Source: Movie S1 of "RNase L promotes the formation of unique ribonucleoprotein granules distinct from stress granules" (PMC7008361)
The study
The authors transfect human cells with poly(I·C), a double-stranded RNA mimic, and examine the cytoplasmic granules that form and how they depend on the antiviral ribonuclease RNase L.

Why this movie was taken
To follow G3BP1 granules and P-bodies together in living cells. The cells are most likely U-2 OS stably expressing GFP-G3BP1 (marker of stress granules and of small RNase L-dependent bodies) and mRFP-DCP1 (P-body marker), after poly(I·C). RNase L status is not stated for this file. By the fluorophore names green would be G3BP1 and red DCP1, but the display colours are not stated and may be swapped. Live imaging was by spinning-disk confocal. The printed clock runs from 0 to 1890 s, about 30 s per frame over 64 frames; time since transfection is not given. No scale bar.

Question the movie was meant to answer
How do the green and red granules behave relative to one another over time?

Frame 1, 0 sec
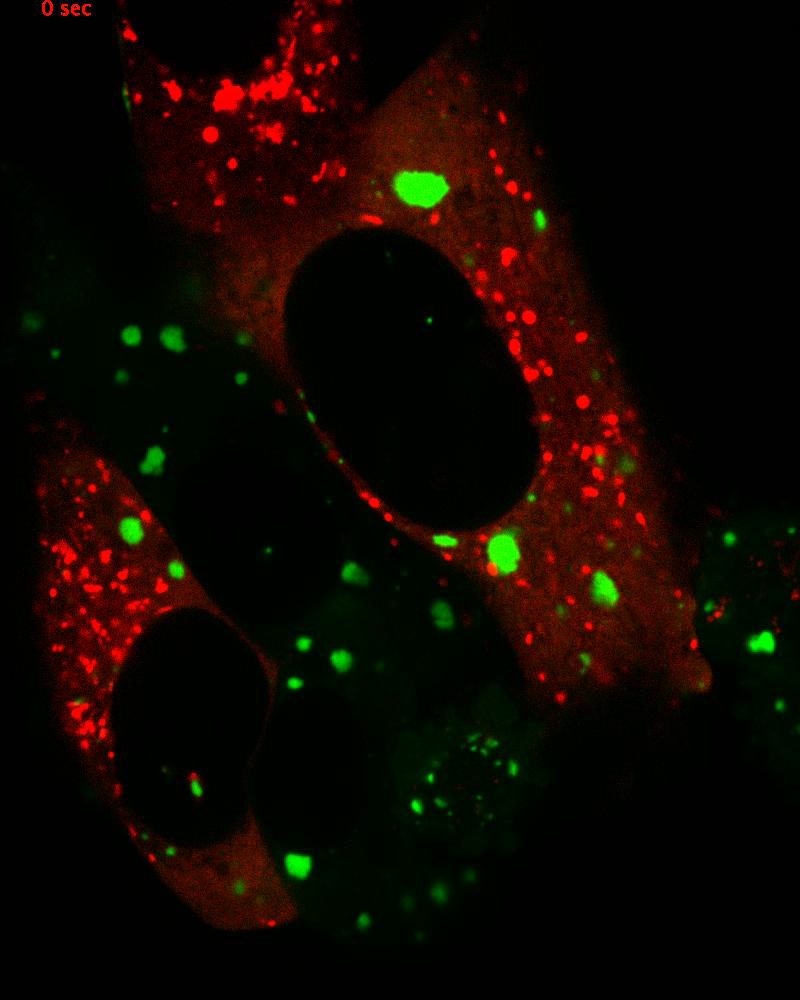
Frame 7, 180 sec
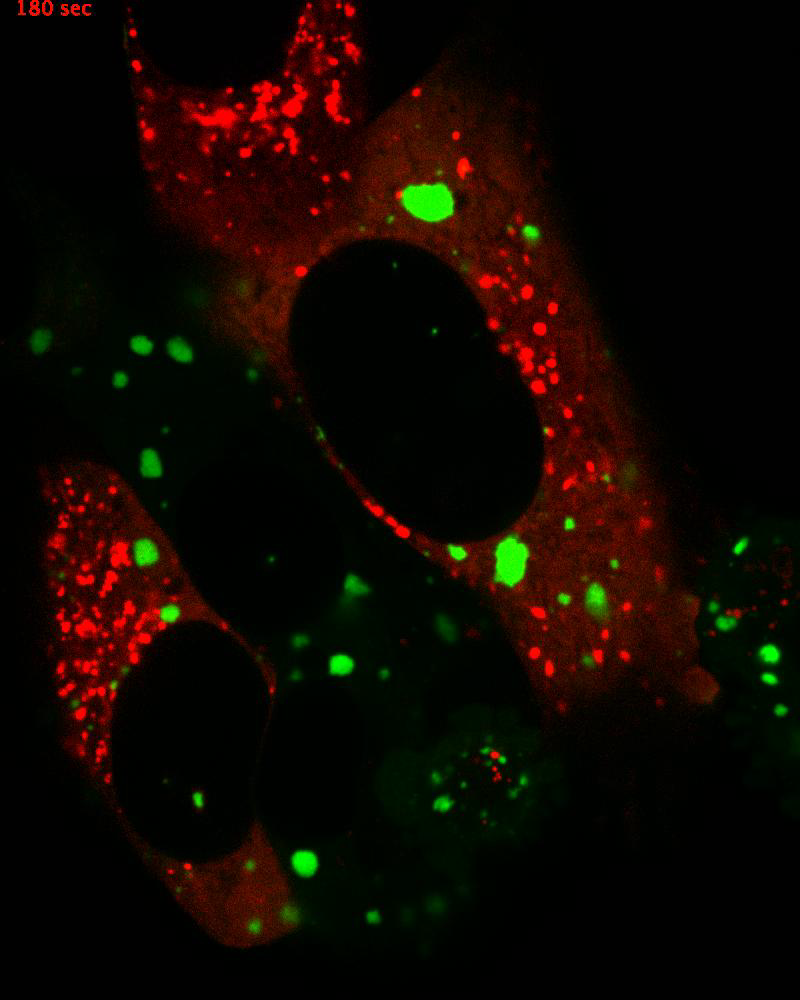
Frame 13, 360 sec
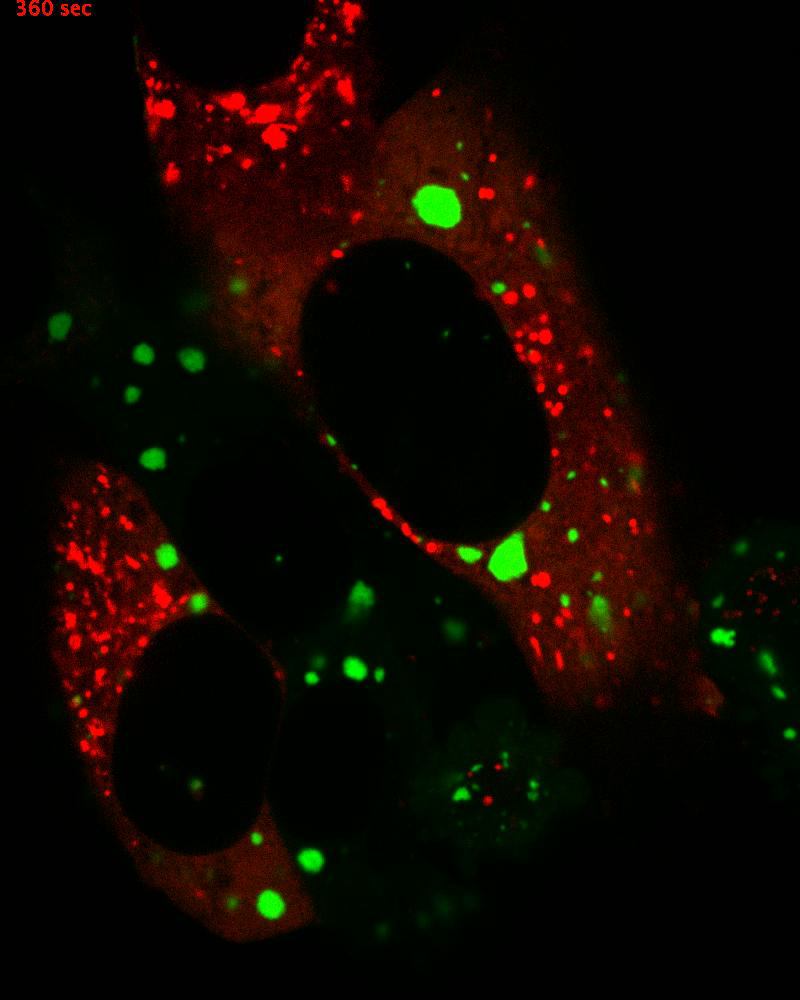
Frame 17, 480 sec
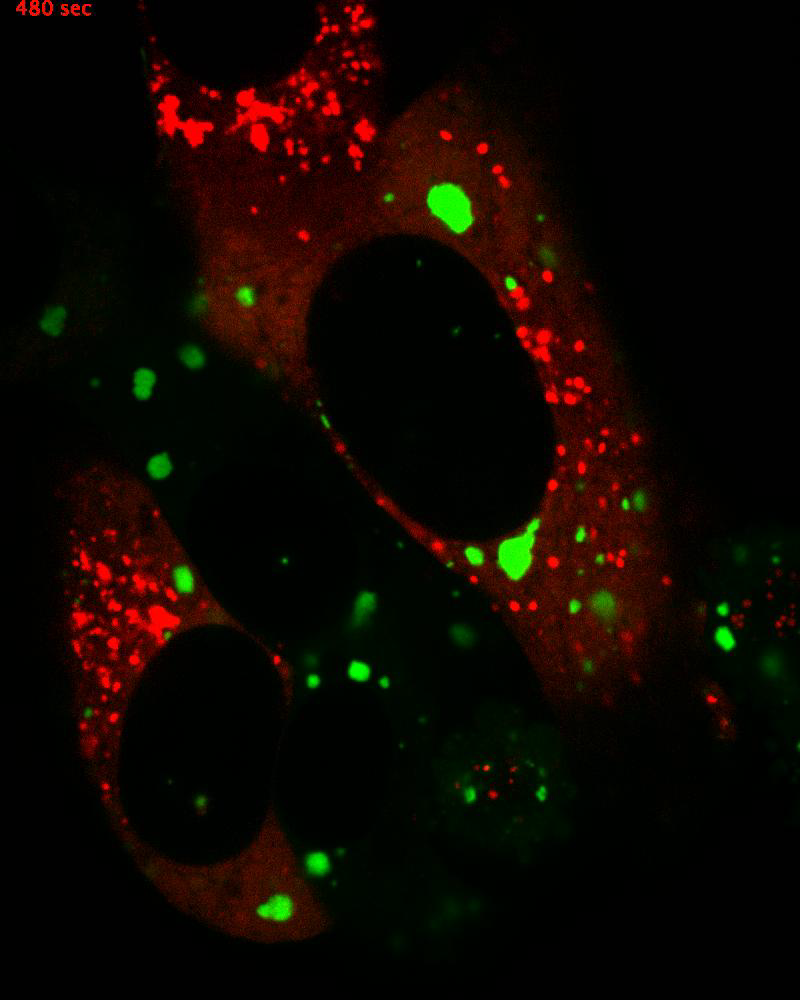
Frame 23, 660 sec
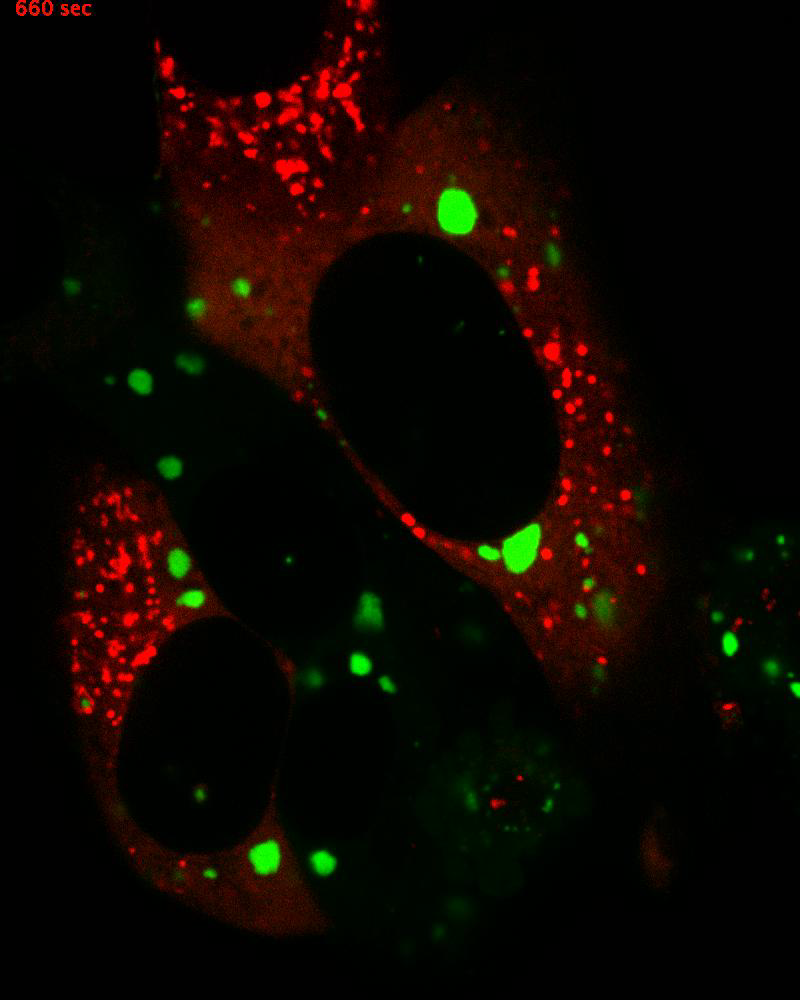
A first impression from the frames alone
A G3BP1 focus inside the nuclear outline is paired with DCP1 signal for about 16 min and appears to turn with the nucleus. Seen: a small G3BP1 focus lies inside the nuclear outline throughout, with DCP1 signal touching or overlapping it in many sampled frames up to about 960 s, then only a faint focus. Every other contact between the two types is shorter. The nuclear long axis tilts from near vertical to oblique, and the focus shifts from just below centre toward the lower left, in the same sense. Inference: the focus is attached to the nucleus or sits in a nuclear pocket, and does not drift freely above it. A narrow cytoplasmic invagination that traps one granule of each type would explain both the pairing and its long life, and would make geometry, not affinity, the cause of the longest contact. A true nuclear G3BP1 focus is the less likely and more novel reading. The rotation estimate is by eye.

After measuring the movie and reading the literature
RNA granule turns with one cell's nucleus
In one stressed human cell, a small green RNA granule seen inside the nuclear outline turned with the nucleus by about 40 degrees over half an hour, and red granule signal stayed beside it for the first 17 minutes; a fold in the nuclear surface could explain both, but this was not tested.

This report rests on one red-green pair in one nucleus. The test that would settle its cause, a z-stack with nuclear-envelope and DNA labels, does not exist for this movie.

What is seen. A green (probably G3BP1) focus lies inside the nuclear outline of the lower-left cell in 64 of 64 frames. The nuclear axis turns from 86 to 44 degrees and the focus follows it (r = 0.985, residual SD 3.2 degrees). Rotation plus translation leaves 7.5 px of error, against 26.8 px for translation alone. So this focus does not drift freely over the nucleus. Red (probably DCP1) signal is beside it in 34 of 34 frames up to 990 s, above the 90th percentile of red-free controls, against runs of 0-2 frames at four positions nearby. Elsewhere in the eroded nucleus no spot of either colour is found.

What narrows it. Red is strong in only 7 of those 34 frames and changes side, so it is not one rigid pair. Whether one or several red bodies are involved cannot be told. Red lies near the nuclear long axis in 24 of 34 frames but in only 2 of 11 late ones, so a straight tube is not shown. The first reader's claim that all other contacts are shorter fails as measured: 4 of 36 other green tracks have red nearby for as long or longer, though in crowded cytoplasm where displaced controls also score 23-54 frames. In a second nucleus, two of two tracked foci have no red partner in any of 64 frames. Pairing is therefore not a general feature of foci inside the outline.

Cause, inferred. A dent, fold or invagination holding cytoplasmic granules is most likely (about 62%). A surface tether (22%), a true nuclear body (12%) and an optical artefact (4%) remain. Other movies give suggestive cases only: foci along a line inside one nuclear outline, and a granule at a nuclear concavity. None of 4 opened movies repeats the co-rotating pair. That geometry rather than affinity prolongs contact is untested.

Source and literature. All six figures were opened. Only Figure 1 shows G3BP1 with DCP1, in fixed cells, and none plots position against the nucleus. Searched text does not mention it. The nearest paper opened, PMC6824578, describes RNP-rich nuclear invaginations after a bacterial toxin and argues that they are not invaginated stress granules or P-bodies. What is left as new is one live example, useful mainly as a caution when contact times are measured near nuclei.

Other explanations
1. Granules tethered on the upper or lower nuclear surface, no pocket (about 22%). FOR: would also co-rotate; brightness varies as in defocus. AGAINST: both colours confined to one site. A tether and a shallow dent look alike here.

2. True intranuclear G3BP1 focus, possibly with DCP1 (about 12%). FOR: co-rotation; foci in a nucleus with no visible cytoplasmic signal; green-only foci in the second nucleus, with stable spacing (pair SD 0.8-1.0 px) and no red in 0 of 64 frames for 2 of 2. AGAINST: bright red appears at P in two to four separate episodes (frames 1, 8, 24-27, 34), as cytoplasmic P-bodies would by moving in and out of plane.

3. Bleed-through, autofluorescence or compression fringe (about 4%). AGAINST: red/green at the site ranges from about 0.1 to above 10; red exceeds the control 90th percentile in 34 of 34 frames. The weak red of frames 2-7 and 9-23 is more open to this than the 7 strong frames. Likely for dim Q, where red, green and some blue run together.

4. Free drift over the nucleus: rejected for this focus by the rotation model.

5. Swapped colours: names would exchange, geometry stands. Not stated in the source; size, number and faster red loss fit green = G3BP1 (inference).

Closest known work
NEAREST, opened (passages): PMC6824578. A bacterial toxin induces deep cytoplasmic nuclear invaginations rich in mRNA and RNA-binding proteins. Same: messenger-RNP material in nuclear invaginations. Differs: other trigger; the authors argue against invaginated stress granules and exclude P-bodies; passages read show no live two-marker tracking. Left as new: one live example of a G3BP1 focus turning with a nucleus and accompanied by DCP1 signal. The invagination itself is not shown here.

PMC7008361 (source, passages, opened): long P-body docking with RNase L bodies in cytoplasm; no nuclear pocket found.

Abstracts only, not opened: PMC9243388 (nucleoplasmic reticulum, the container); PMC6351838 (tau-induced invaginations accumulate mRNA in Drosophila); PMC11998503 (a herpesvirus protein draws G3BPs into the nucleus, so nuclear G3BP has precedent).

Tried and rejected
- 'Every other contact is shorter': run at check; 4 of 36 other green tracks equal or exceed 34 frames, in crowded areas with controls of 23-54. Dropped.
- Pairing as a rule for nuclear-outline foci: 0 of 2 tracked foci in the second nucleus paired. Dropped.
- Red moving along a straight tube: 24 of 34 frames near the long axis overall but 2 of 11 from frame 24. Reduced to 'red changes side'.
- Threshold segmentation leaked into the neighbouring cell; replaced by robust ellipse fit.
- Tracking single foci in other1 jumped between neighbours; windowed linking gave only a modest difference.
- Second nucleus: windowed linking gave pair SD 2.6-3.3 px against 5-6 px in cytoplasm (3-6 pairs), larger than the 0.8-1.0 px from direct tracking. The two disagree in size but not in direction.
- P-Q distance after frame 39 not used.
- Bleaching: total red falls from 13.5 to 7.1 million counts, green from 5.8 to 4.6; may contribute to loss of red after frame 34, cannot explain its return at frames 24-27.
- No near-identical consecutive frames.

